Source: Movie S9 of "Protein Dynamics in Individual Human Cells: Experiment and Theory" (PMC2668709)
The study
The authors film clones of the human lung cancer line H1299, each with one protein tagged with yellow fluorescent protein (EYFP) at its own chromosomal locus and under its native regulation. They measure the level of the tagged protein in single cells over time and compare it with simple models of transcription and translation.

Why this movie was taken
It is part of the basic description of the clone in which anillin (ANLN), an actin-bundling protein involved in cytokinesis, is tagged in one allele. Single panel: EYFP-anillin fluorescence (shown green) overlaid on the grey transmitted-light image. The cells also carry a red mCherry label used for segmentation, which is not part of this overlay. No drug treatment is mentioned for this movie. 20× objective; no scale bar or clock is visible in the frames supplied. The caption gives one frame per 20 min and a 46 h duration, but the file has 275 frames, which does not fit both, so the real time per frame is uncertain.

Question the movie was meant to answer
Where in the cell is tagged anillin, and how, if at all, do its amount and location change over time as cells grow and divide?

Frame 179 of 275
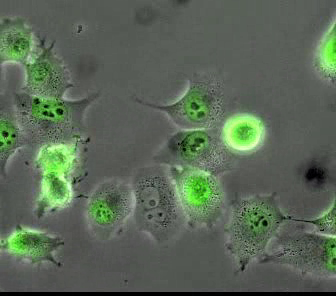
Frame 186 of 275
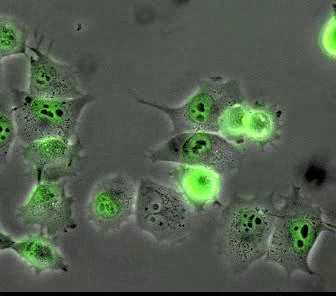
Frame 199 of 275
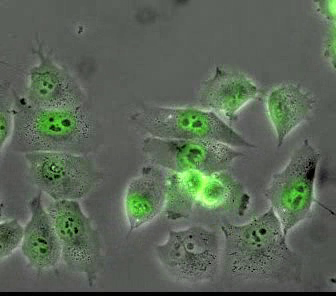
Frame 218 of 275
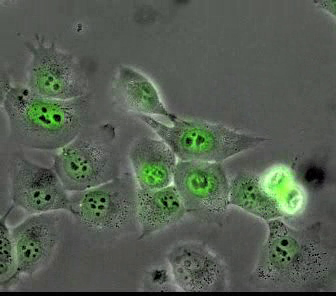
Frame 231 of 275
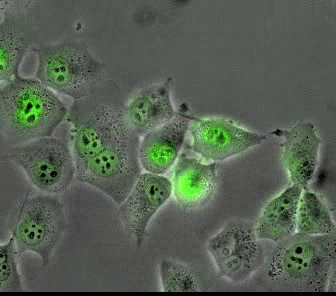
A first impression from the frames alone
Two separate-looking sisters merge into one binucleate cell about 50 frames after cleavage and keep reaccumulating anillin. Seen: the sisters flatten, rebuild nuclei and lie side by side. The thin border between them is present at frame 227 and gone at frame 228. Their nuclei then abut and their granules mingle within one outline to the end. Their nuclear anillin reaches a minimum around frames 204 to 210 and recovers, including after the merger. Known: an intercellular bridge can regress if abscission fails, and anillin helps stabilise the furrow and bridge. Inference: this is probably very late cytokinetic regression, well into the next interphase and in the clone whose tagged protein acts in cytokinesis. Their bridge showed no clear anillin focus around frame 186, unlike some others here, which hints at a weak bridge. Fusion after abscission, or one cell sliding over the other, is not excluded.

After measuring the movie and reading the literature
Sister cells rejoin into one two-nucleus cell
In one of nine cell divisions examined in this movie, two daughters that had spread out with a visible border between them lost that border about 50 frames after dividing and became what looks like one cell with two nuclei, each still building up anillin on the usual schedule.

The tests that would settle the cause (a membrane or midbody marker, photobleaching across the border, the next mitosis) are not available in these files. What follows separates what is seen from what is inferred, and it rests on one event, 1 of 9 divisions shown, not all of which were followed long enough.

Seen: the cell that cleaves at frame 177 has a bright anillin furrow. Its daughters flatten, rebuild nuclei and lie side by side with a phase-bright border. Both nuclei are tracked without a gap from 185 to the end and by eye back to the furrow, so they are sisters. The border runs clearly at 216-225, with a small dark dot on it in most frames from about 211 to 224. It is nearly lost at 226, a faint trace at 227 and gone at 228. The nuclei close from 58 px apart at 224 to 28 at 230 and stay 27-28 px apart for the remaining 45 frames while the cell crosses the field. No other neighbouring pair is held as tightly: SD 0.94 px against 2.2 for the next and a median of 6.2. Against this, an automated border score did not fall at merger, though it also failed to recognise visible borders.

Anillin in each nucleus falls until 30-38 frames after cleavage, then rises through the merger to about 119 units. Two sisters that stayed apart follow the same course, which is that of Figures S7 and S8. The recovery is ordinary.

Inferred: late regression of an uncut bridge is most likely, because the partner is the sister and a midbody-like dot lies on the border until it opens. Fusion after abscission is a real rival that nothing measured here excludes, and overlap of two cells is less likely. The dot was not compared with other sister borders. A weak bridge focus is not a supported cause, as pairs A and B also lacked one. The levels of the two nuclei converge before merger, but separated sisters drift as much.

Caption and Text S1 disagree on duration, 46 h or 92 h. The cycle of about 160 frames favours 10 min per frame, so about 8.5 h after cleavage.

The paper does not report the event. The nearest opened paper shows sisters merging 4-16 h into cytokinesis in a lung cancer line under chrysotile, with mislocalised anillin. Spontaneous regression is known in Hodgkin cells, where some apparent fusions were false. What is left as new is one untreated H1299 example with native-locus anillin followed through the merger: a new case of a known kind.

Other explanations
Fusion after completed abscission: about 25%. For: clear border for 30 or more frames, no bridge resolved at 192-210. Against: partner is the sister, dot on the border until it opens. No measurement here separates it from late regression.
One cell sliding over the other, still two cells: about 7%. For: 0.8% of Hodgkin-line mitoses looked fused and later rounded up as two cells (PMC4416800); the failed border score does not exclude it; no next mitosis is filmed. Against: locked nuclear spacing, one outline for 47 frames, no second edge.
Focus or compression hiding a thin border: about 1%; neighbouring borders stay visible and the nuclei themselves move together.
Tracking error: about 1%.
Tagged anillin as the cause: cannot be judged from one event; it could underlie either of the first two.

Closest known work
Nearest, opened: PMC4891019. In RPE-1 and the lung cancer line LC-HK2 under chrysotile, about 20% of cells in mitosis regressed to one cell after 4-16 h in cytokinesis, some after the bridge seemed resolved; anillin at the bridge was mislocalised. Same: delay, appearance, tumour type. Different: fibres are the trigger; no drug is mentioned here.
PMC4416800 (opened): untreated Hodgkin cells, 3.2% of 250 mitoses regressed from a thin bridge; 0.8% only appeared to fuse. Same: no treatment. Different: lymphoma, no anillin level.
PMC3909275 (opened): a mutant anillin construct causes abortive cytokinesis and binucleate cells; not a tag at the native locus.
PMC12217976 and PMC5412395 (opened): failed checkpoint or v-Src, furrow regression, binucleation.
PMC3870723, Rengstl 2013 (not opened, cited in PMC4416800) and PMC5432067 (opening only): re-fusion of tethered Hodgkin sisters.
Left as new: one untreated H1299 example, with native-locus anillin followed in both nuclei through the merger.

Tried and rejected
Automated border score: failed, did not separate visible borders from none and rose rather than fell at merger; border timing rests on viewing. Missing bridge-anillin focus as a predictor: rejected, A and B also lacked one. Splice or frame jump: rejected. Pre-merger convergence as evidence of an open bridge: rejected, the separated pair A drifts by as much. Not done: scoring dots on other sister borders, tracking granules, following all nine pairs past frame +51, dense viewing of every division in S1 and S4. Cannot be done with these files: membrane continuity, photobleaching, red segmentation label, next mitosis.

